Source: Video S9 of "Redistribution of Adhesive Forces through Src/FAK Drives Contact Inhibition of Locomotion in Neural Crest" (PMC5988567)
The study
The authors culture Xenopus laevis cranial neural crest cells on fibronectin, film pairs that collide, and use inhibitors, force measurements and laser ablation to ask how cell-matrix and cell-cell adhesions take part in what cells do after a collision.

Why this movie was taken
It is one of a set of ablation tests on colliding pairs treated with the FAK inhibitor PF-573228. Here a laser is aimed for 30 s from time 0 at the cell-matrix adhesions near the cell-cell contact. Top panel: membrane RFP (red) outlines the cells and GFP-FAK (green) marks cell-matrix adhesions. Bottom panel: bright field of the same field; these cells contain yolk platelets. Olympus FV1000 microscope, 60x lens, a frame every 30 s; the printed clock (min:s) runs from 00:00 to 04:00. The sequence is shown twice, and a yellow box marks the ablated area on the second pass. The length of the scale bar is not stated for the movie.

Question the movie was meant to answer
In FAK-inhibited cells, what happens to the contact between the two cells, and to the cells themselves, after the matrix adhesions near it are ablated?

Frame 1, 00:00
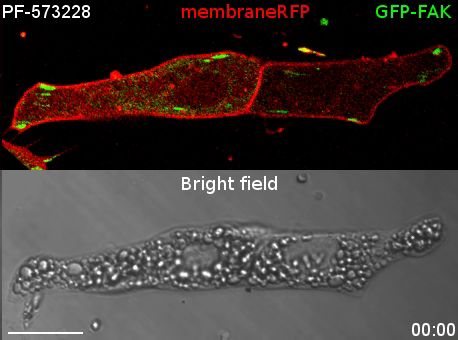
Two cranial neural crest cells have met and are held end to end by a cell-cell contact, while each also grips the fibronectin beneath it. Such contacts are known to be built on N-cadherin, which is not labelled here. The grip on fibronectin runs through integrin adhesions, where GFP-FAK collects in short, elongated plaques. In colliding neural crest cells, adhesions near a new contact normally disassemble, protrusion shifts to the free ends, and the cells pull apart. PF-573228 blocks FAK's kinase activity, which should slow adhesion turnover; GFP-FAK still reports where FAK sits, but not whether it is active.

At this moment the membrane marker shows one continuous, nearly straight contact with no gap. Both cells are stretched along a common axis, with plaques at their far ends and others along their edges flanking the contact. This fits adhesions near the contact still anchoring the cells and perhaps shielding it from traction generated at the outer ends, though no force is measured here. Bright field shows both cells packed with yolk platelets around clearer areas that are probably the nuclei.

Ablation asks whether losing these inner anchors shifts load onto the contact. If so, the contact might deform or break and the cells recoil; if not, they should stay joined.

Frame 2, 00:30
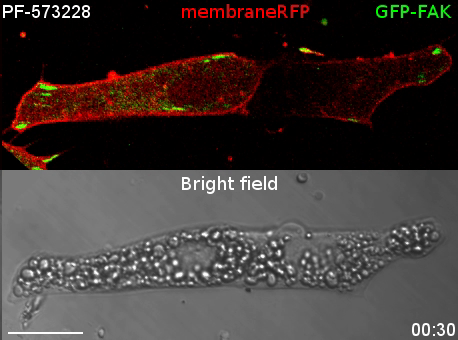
The laser has struck one side of the contact, in the cell with the narrow outer arm, and the pair has held together so far. That cell's GFP-FAK plaques beside the contact have vanished, and a plaque at its outer corner, beyond the targeted area, has lost nearly half its signal. The plaque at its arm tip and the partner's plaques persist. Membrane RFP and diffuse GFP-FAK have dimmed through much of the struck cell, so bleaching explains part of the loss, and fluorescence alone cannot prove that the adhesions were severed.

Bright field shows that the cell was physically disturbed: a smooth, platelet-free bulge has risen from its edge near the nucleus, and yolk platelets have shifted around it. The bulge is probably a bleb, where internal pressure pushes out membrane that has come loose from a weakened actomyosin cortex.

The cell bodies remain continuous in bright field, and the partner's border has barely moved. The contact therefore survives the first 30 s, perhaps bearing more tension now, but neither cell has clearly recoiled.

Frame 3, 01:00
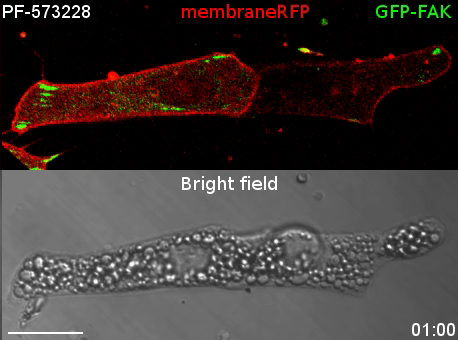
The contact is starting to change shape and to shorten, though the pair has not clearly separated. The partner's border, a nearly straight slant at 00:30, now bows outward. The partner has drawn back at both ends of the contact: one corner has slid along the junction, leaving a notch between the cells, and at the opposite corner a small foot of membrane has withdrawn. The pair is now about a fifth narrower at the contact than at 00:00. A border held taut from its corners would stay straight, so the rounding probably means that attachment has loosened at its ends. The ablated cell's membrane is too dim to show whether a gap has opened.

The partner keeps its plaques beside the contact, and both outer ends stay in place, so this is local yielding rather than recoil of whole cells.

The ablated cell is changing more. Its bulge has grown into a broad dome around the clear, probably nuclear region, while platelets beyond it lie in a looser, flatter array, cleared from the neck of the outer arm. This suggests cortical failure and cytoplasmic flow, perhaps with swelling from laser injury, so released adhesion tension is not the only explanation for the altered contact.

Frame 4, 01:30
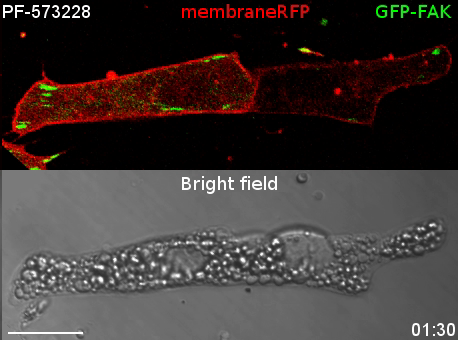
The pair stays joined, and one end of the contact has re-formed while the other stays pulled back. The partner's bowed border has become angular: the corner whose foot had withdrawn reaches out again along the ablated cell's edge, and a short, straight stretch of membrane spans the join. At the opposite corner the notch remains, and the contact is no wider than at 01:00. The rounding was therefore partly reversible, but the lost width has not come back, and a straighter border alone does not show that tension was restored.

The ablated cell's outline is clearer in membrane RFP, perhaps through lateral diffusion of unbleached marker, and shows no obvious gap at the contact. The partner regains GFP-FAK signal in a patch near its re-extended corner, where a fainter one lay at 00:00; this may be an adhesion reinforcing there, though a focus change could contribute.

The ablated cell has not recovered. Its dome is slightly lower but broader, and the neck of the outer arm still holds few platelets. The GFP-FAK cluster along the arm's inner edge has faded to less than half its starting brightness while the tip plaque holds, so the arm's grip may be weakening before it shortens; exchange with bleached GFP-FAK could add to the fading.

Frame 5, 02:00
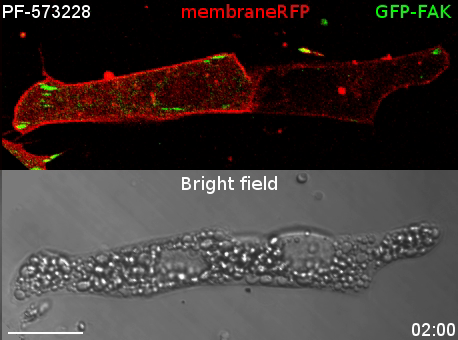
The pair remains joined, but the contact looks looser at its notched end. There the partner's border and a second, fainter membrane line, probably the ablated cell's own border, enclose a wider wedge than at 01:30. The two lines diverge toward the notch and converge toward the opposite corner, which holds the position it regained. This suggests partial peeling at one end, although a tilted contact could look similar, and the width of the pair at the contact has not changed.

The ablated cell's dome now begins to sink, and platelets move back into the neck of its arm, so its cortex may be regaining contractility. The arm tip has shortened slightly and become more angular, still holding its GFP-FAK plaque.

The partner's mid-body bulges along one edge in both membrane RFP and bright field, and its yolk platelets have shifted, consistent with slackening or local cortical contraction moving cytoplasm. The plaque inside that edge starts to dim as the bulge spreads past it, while the large far plaques and those near the contact hold. The partner's grip is therefore weakening locally at mid-body. Neither cell shows the large recoil expected if a heavily loaded contact had snapped.

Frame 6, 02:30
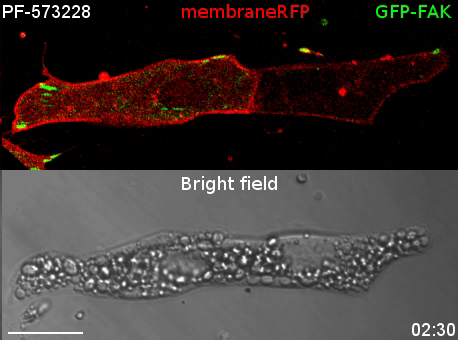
The pair stays joined, and the contact is closing up again. The two membrane lines that diverged at 02:00 are now one rounded border, the partner's membrane having advanced into the space. The apparent peeling was therefore reversible, or partly a tilted contact, and not the start of separation.

The main change is that both cells are drawing cytoplasm inward while their outer tips stay attached. The partner swells on both flanks around its probable nucleus and narrows toward its far end, where yolk platelets have pulled back from the membrane margin. In the ablated cell, platelets have also retreated from the arm tip and the dome has flattened back to about the original cell edge. Actomyosin contraction probably drives this, with the remaining adhesions resisting shortening.

The partner's large far plaques and those along one edge near the contact persist, but the mid-body plaque along its opposite edge keeps fading, and the smallest far plaques have begun to. Plaques of a neighbouring cell in the same field hold their brightness, so general bleaching or focus drift does not explain this; the partner is probably losing adhesions there, although its basal membrane could be lifting locally.

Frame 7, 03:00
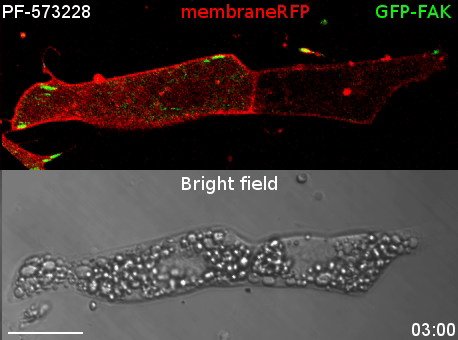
The contact has straightened into a short junction, and the pair remains joined with no gap in membrane RFP. Bright field now shows a deeper notch on one side and a clear seam between the two cells' yolk platelets. A straight border fits tension along the junction, probably from actomyosin, though straightness alone does not show how hard the cells pull on each other, and at the matrix level the contact is no narrower than at 02:30.

The partner's bulge on one flank has flattened into a taut edge running to its corner at the contact, where the GFP-FAK plaque persists. The swelling I described on both flanks was therefore transient on that side. Along the opposite, still swollen flank the mid-body plaque has nearly gone, with less than half its starting brightness, and the smaller far plaques fade too. The large far plaques hold. A thin membrane process near them, bent or straight in earlier frames, now hooks over at its end, as a free filopodium would.

The ablated cell draws in from its outer arm: platelets retreat further and the tip's membrane becomes faint and ragged around a remaining GFP-FAK spot, suggesting slow retraction from a point still attached. Retraction is thus at a free end, not at the contact.

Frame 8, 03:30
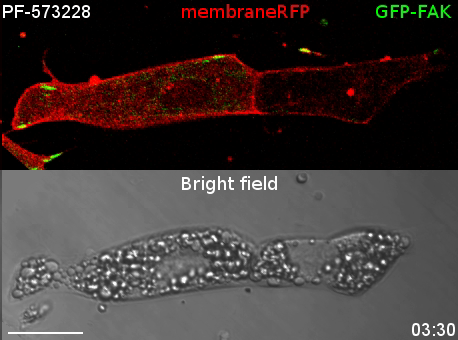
The two cells are now contracting around their own centres, yet the contact between them holds. In the ablated cell, the yolk platelets of the outer half pack into a rounded mass, and the arm tip pulls in further in bright field. Its membrane withdraws from the GFP-FAK spot, which dims and stays behind on the matrix, so the slow retraction from an attached point that I described at 03:00 is now becoming a release of that tip.

The partner's platelets empty from the neck between its main body and far lobe, while membrane RFP there stays broad. Its thicker body is probably contracting above a basal membrane still held by the large far plaques; smaller plaques there and at mid-body keep fading.

The junction remains short and straight, without a gap, although the notch beside it deepens as both bodies round up. Three minutes after ablation ended, contraction is detaching a free end rather than separating the cells; laser injury could contribute.

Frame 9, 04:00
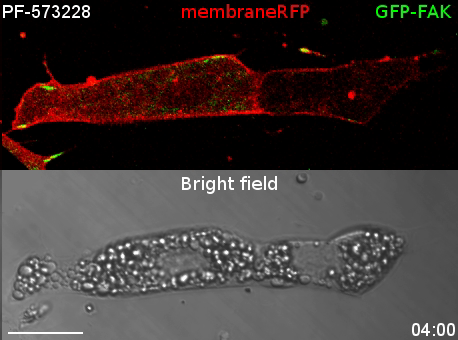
The contact relaxes again but does not part, so the pair is still joined three and a half minutes after ablation ended. The straight junction has become a broader, blurred border that curves around the ablated cell's rounded end, and the notch beside it has opened wider without deepening. The straightness I described at 03:00 and 03:30 was therefore another passing phase; a tilted or overlapping contact could explain the blur.

The ablated cell keeps contracting in its outer half, where platelets pack into a tighter mass and a smooth dome rises along one edge, probably cortical contraction or another bleb. Its tip has barely shortened in bright field, and the dim GFP-FAK spot remains on the matrix, joined to the cell only by thin membrane strands, so release there is slow.

The partner's remaining flank bulge flattens, and the plaque near the contact corner persists. Its two main far plaques remain but have shrunk to roughly half their earlier area, and the smaller ones beside them are gone, so its outer grip is weakening too. A thin process now projects from the corner near the contact, either a filopodium or a retraction fibre. Losing the inner adhesions did not separate this FAK-inhibited pair within these minutes. Little tension may have loaded the contact, or weakening outer anchors may have let tension fall, though no force was measured.

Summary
Two FAK-inhibited neural crest cells, joined end to end, probably pull through actomyosin against fibronectin adhesions and their shared contact. At 00:00 the contact was continuous, and GFP-FAK plaques flanked it and marked the outer ends. By 00:30 the laser had removed GFP-FAK signal from one cell's plaques beside the contact, dimmed its membrane RFP and raised a bleb-like dome, which had flattened by 02:30. The pair narrowed at the contact by about a fifth by 01:00 and a quarter by 01:30, with a notch on one side, then kept that width. The border still changed shape: rounded at 01:00, angular at 01:30, apparently partly peeled at 02:00, straight at 03:00 and blurred at 04:00. It hardly moved along the pair's axis.

The larger changes came away from the contact. In the ablated cell, GFP-FAK faded at the outer corner by 00:30 and along the arm by 01:30; the arm then withdrew from about 02:30, shortening the platelet-filled cell by about a fifth and leaving a dim GFP-FAK spot and thin membrane strands. The partner lost its mid-body plaque between about 02:00 and 03:30, its main far plaques shrank to about half, and platelets left its neck.

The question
The contact deformed and narrowed but did not break, and neither cell recoiled from it. Instead, the ablated cell retracted its free end toward the pair. The 00:00, 01:00, 02:00, 03:00 and 04:00 frames show this best.

The movie answers partly. It is clear that this pair stayed joined for three and a half minutes after ablation ended. That is short: in this study most untreated pairs separate within 15 minutes of colliding, so later separation remains possible. Why the contact held is not clear: the GFP-FAK loss includes bleaching, the partner kept at least one plaque near the contact, the laser injured the cell, and tension was not measured. In a companion movie the laser covered the contact itself in another FAK-inhibited pair, and that contact also dimmed, shortened and stayed closed for four minutes, so lack of recoil does not single out the inner adhesions. One pair without a sham ablation cannot show that FAK inhibition kept the cells together.

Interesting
1. The ablated cell's arm lost GFP-FAK before it retracted: the inner cluster was below half by 01:30, while clear shortening came at 02:30. Outer adhesions may therefore have failed first, under shifted load or after injury. My confidence in the order is moderate, because exchange with bleached GFP-FAK could dim plaques too, although the tip plaque stayed bright for the first minute. A second adhesion label bleached without ablation, and traction microscopy with equal-dose ablation away from adhesions, would separate these.

2. The partner, not visibly hit, lost its mid-body plaque and smaller far plaques, and its platelets left the neck (02:00–04:00). A neighbouring cell's plaques stayed bright, so bleaching and general focus drift do not explain it. In fibroblasts, GFP-FAK stays at adhesions for many minutes, up to twice as long without FAK kinase activity (PMC3430618), so loss in under two minutes looks more like mechanical detachment than ordinary turnover. A mechanical or calcium signal may cross the contact. Calcium imaging, z-stacks and ablation of single cells would test this.

3. The contact lost its width early and then only changed shape. This may mean that attachment gave way at its ends soon after ablation and a stable core held, with pulses of junctional actomyosin bending it; my confidence in the pulses is low because tilt or focus could mimic them. Faster three-dimensional imaging of N-cadherin and myosin, with and without blebbistatin, would test it.

